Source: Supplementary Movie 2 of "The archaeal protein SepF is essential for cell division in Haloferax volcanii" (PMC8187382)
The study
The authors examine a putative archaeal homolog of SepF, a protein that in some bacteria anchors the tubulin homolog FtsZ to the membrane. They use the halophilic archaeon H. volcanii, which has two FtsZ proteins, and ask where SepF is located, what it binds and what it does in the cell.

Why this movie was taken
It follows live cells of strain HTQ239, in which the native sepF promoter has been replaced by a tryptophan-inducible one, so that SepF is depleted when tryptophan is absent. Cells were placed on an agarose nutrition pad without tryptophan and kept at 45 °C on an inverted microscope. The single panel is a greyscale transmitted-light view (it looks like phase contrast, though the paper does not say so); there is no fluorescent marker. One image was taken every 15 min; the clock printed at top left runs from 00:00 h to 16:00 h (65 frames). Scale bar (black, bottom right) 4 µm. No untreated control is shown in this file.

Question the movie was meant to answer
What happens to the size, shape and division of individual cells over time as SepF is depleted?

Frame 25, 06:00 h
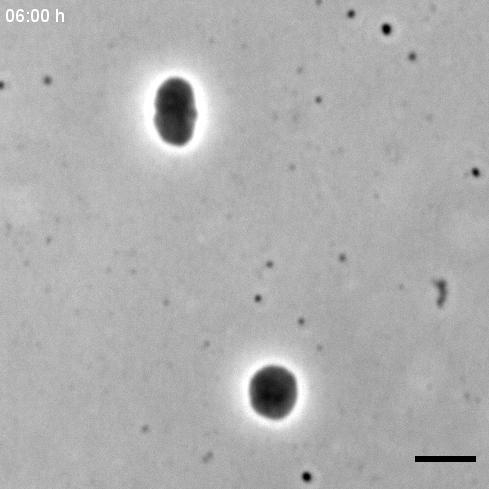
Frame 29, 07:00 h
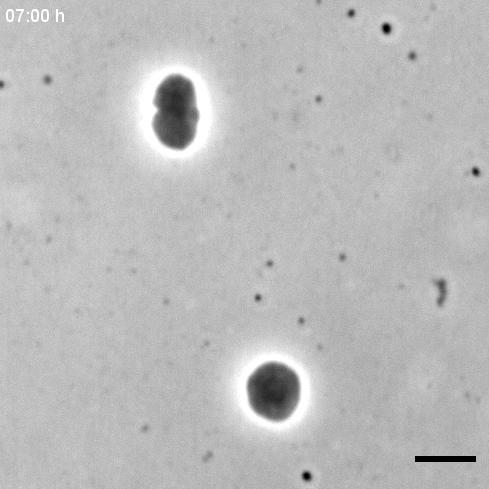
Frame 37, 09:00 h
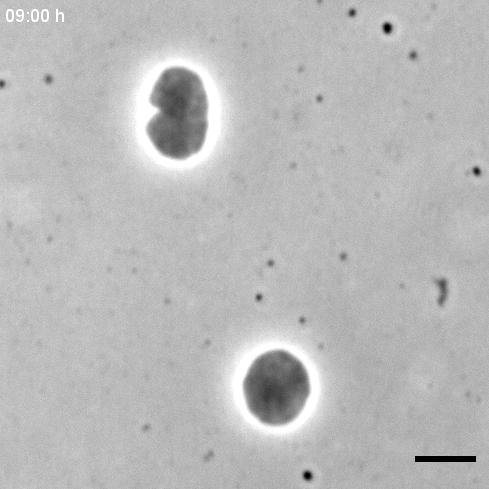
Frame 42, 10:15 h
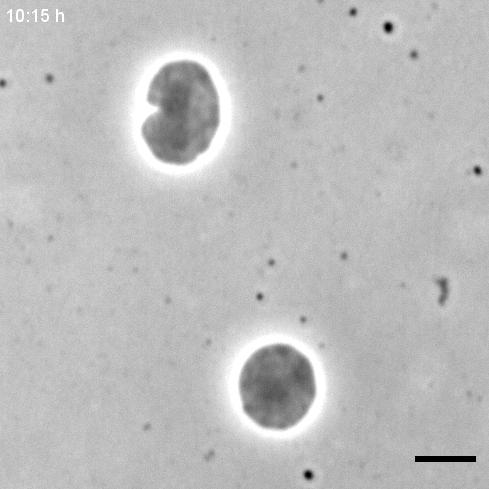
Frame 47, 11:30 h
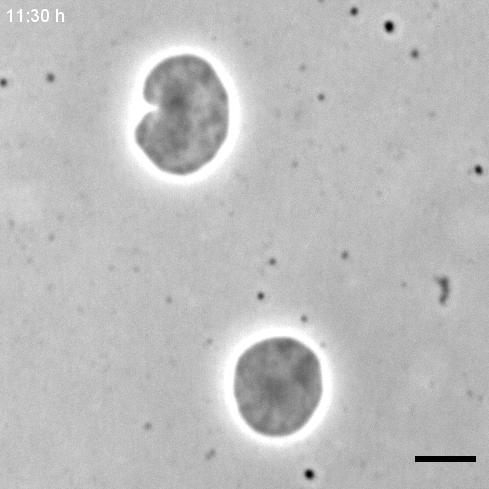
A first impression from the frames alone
A one-sided cleft whose tip stays fixed to the pad for about nine hours while the cell grows around it. Seen: a slight notch at about 05:45-06:00 becomes a cleft by 07:00. Its tip then stays nearly stationary relative to pad particles while both lobes advance past it and the opposite flank moves away, so the cell thickens across the site. Known: normal H. volcanii division narrows the cell at an FtsZ-based midcell site. Inference: the cleft marks an envelope patch that neither grows nor moves. It could be a division arc built with residual SepF that holds the envelope without constricting it, a domain with no S-layer insertion, or a spot stuck to the pad. It appears only in the longer cell, perhaps because that cell was nearer division when depletion began. A stalled arc that suppresses local growth without constricting would be a new kind of intermediate.

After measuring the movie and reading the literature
A stalled cleft stays put as cell spreads
In one archaeal cell losing the division protein SepF, a one-sided notch opened near midcell and its tip stayed within about 0.1 µm of one spot on the pad for nine hours while the rest of the outline spread outward; why it stopped there is untested.

What is untested comes first. No label shows FtsZ, SepF or S-layer here, there is one depletion movie with two cells, and no tryptophan was returned. The cause of the cleft is inference.

Normal Haloferax volcanii cells pinch at midcell, and this need not be symmetric. In the movie with SepF present, 1 of 2 starting cells notches first on one flank while SepF-GFP collapses to the other; its neighbour is symmetric. Both then divide.

In the depletion movie the longer cell begins something similar. At about 05:15-06:00 a dent appears close to midcell, with a small bulge facing it, though that flank never furrows. The dent never closes. After registration on particles, the edge at its tip stays at x = 153.3 ± 0.4 px over frames 28-65, without slope; one low threshold drifts 4 px. The edge 11 px above moves 23 px and the opposite flank 65 px. The observation is confirmed for this cleft. It is not general: the round cell gains two late notches, and the one that could be tracked lagged the outline but moved outward 7 px.

The first reader inferred a patch holding the envelope. From frame 49 the interior texture is nearly static too, straining 0-3% per 45 min (up to 6% in the round cell) while outlines grow 8-12%, and the same measurement recovers a synthetic dilation. Earlier intervals reached 6% and 10%, so this covers only the later hours. If texture reports cell material, a margin that stops advancing would look fixed without an anchor.

Why it stops is open. A pad particle is a serious rival (25%): both round-cell notches sit by particles, and a faint particle at the long cell's cleft would have escaped my test. Against it, of 42 catalogued particles at or near the final outlines one gave a notch, and by eye roughly 7 of 15 cells depleted in liquid show one-sided clefts in Fig. 6a. I favour a one-sided furrow stalled by SepF loss (60%), for this cell only.

The source shows this cleft in Fig. 4d and others in Fig. 6a without comment in passages read; it says no division plane was established, yet also that constriction was blocked. It images FtsZ only in filamentous, plasmid-bearing cells. Most supplementary figures were not seen, and Liao 2021 could not be opened. The nearest opened paper is the source itself; new are the fixed tip and its time course. Decisive tests: genomically tagged FtsZ1/FtsZ2 in plasmid-free depleted cells, and tryptophan return while watching the tip.

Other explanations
1. Pad obstacle or adhesion spot (about 25% for the long cell). For: 2 of 2 late notches in the round cell lie within about 5 px of a pre-existing particle, the upper one a strong particle still visible at the notch tip. Against: of 42 catalogued particles at or within 3 px of the two final outlines (39 crossed), 1 gave a notch (the strong upper one was filtered out of that list); a strong particle at the cleft site should be visible in frames 1-4 (injected contrast 25-55 gives -15 to -46 against a background minimum near -5) but contrast 8 would be missed, and contrast about 8 is what lies at the round cell's lower notch; clefts occur in liquid-grown cells. A faint particle is not excluded. The round cell's two notches are also nearly diametrically opposed, as a division plane would be; their cause is open.
2. Patch without S-layer insertion, or an arc actively holding the envelope (about 10%). For: local margin advance is about zero. Against: late interior is also static, so no holding is required. Untested: no label.
3. General raggedness of depleted cells (about 4%). For: the text reports a cragged surface. Against: one persistent cleft near midcell.
4. Drift, focus or halo artefact (about 1%). For: one low threshold drifts 4 px. Against: particle registration; an edge 11 px away moves 23 px.

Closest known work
PMC8187382 (source, opened) is nearest: same strain and movie, blocked constriction and bloated cells; clefts visible in Figs 4d and 6a. Left as new: the fixed tip in one cell, its time course, and the static late interior. PMC8406309 (CdrS; opened by keyword): giant plates and filaments on cdrS-ftsZ2 repression; no one-sided or stalled furrow in returned passages. PMC7157517 (opened by keyword): S-layer glycoprotein and lipid-processing enzymes at midcell, proposed growth site; here the midcell cleft is where the margin does not advance. PMC7611241 (Liao 2021, two FtsZs): not in the open collection, unread; it may describe one-sided or partial furrows. PMC8178401 (archaeal SepF in Methanobrevibacter): abstract opening only.

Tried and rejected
Drift as cause (particle registration; tip SD 0.41 px). Uniform dilation: rejected from f49 only; before that, texture strain in cell 2 reached 0.101 against outline 0.096. Strong particle under the halo: rejected by injection; faint one not. Strong active ingression: retreat only 1.5-2 px (up to 4 px at one threshold). Fixed tips in all clefts: not supported; the round cell's lower notch moved outward 7 px in six frames. Claim that only the longer cell has clefts: wrong. Late mask-based tip positions discarded for halo leakage; automated tracking of the round cell's upper notch failed and it was read by eye.

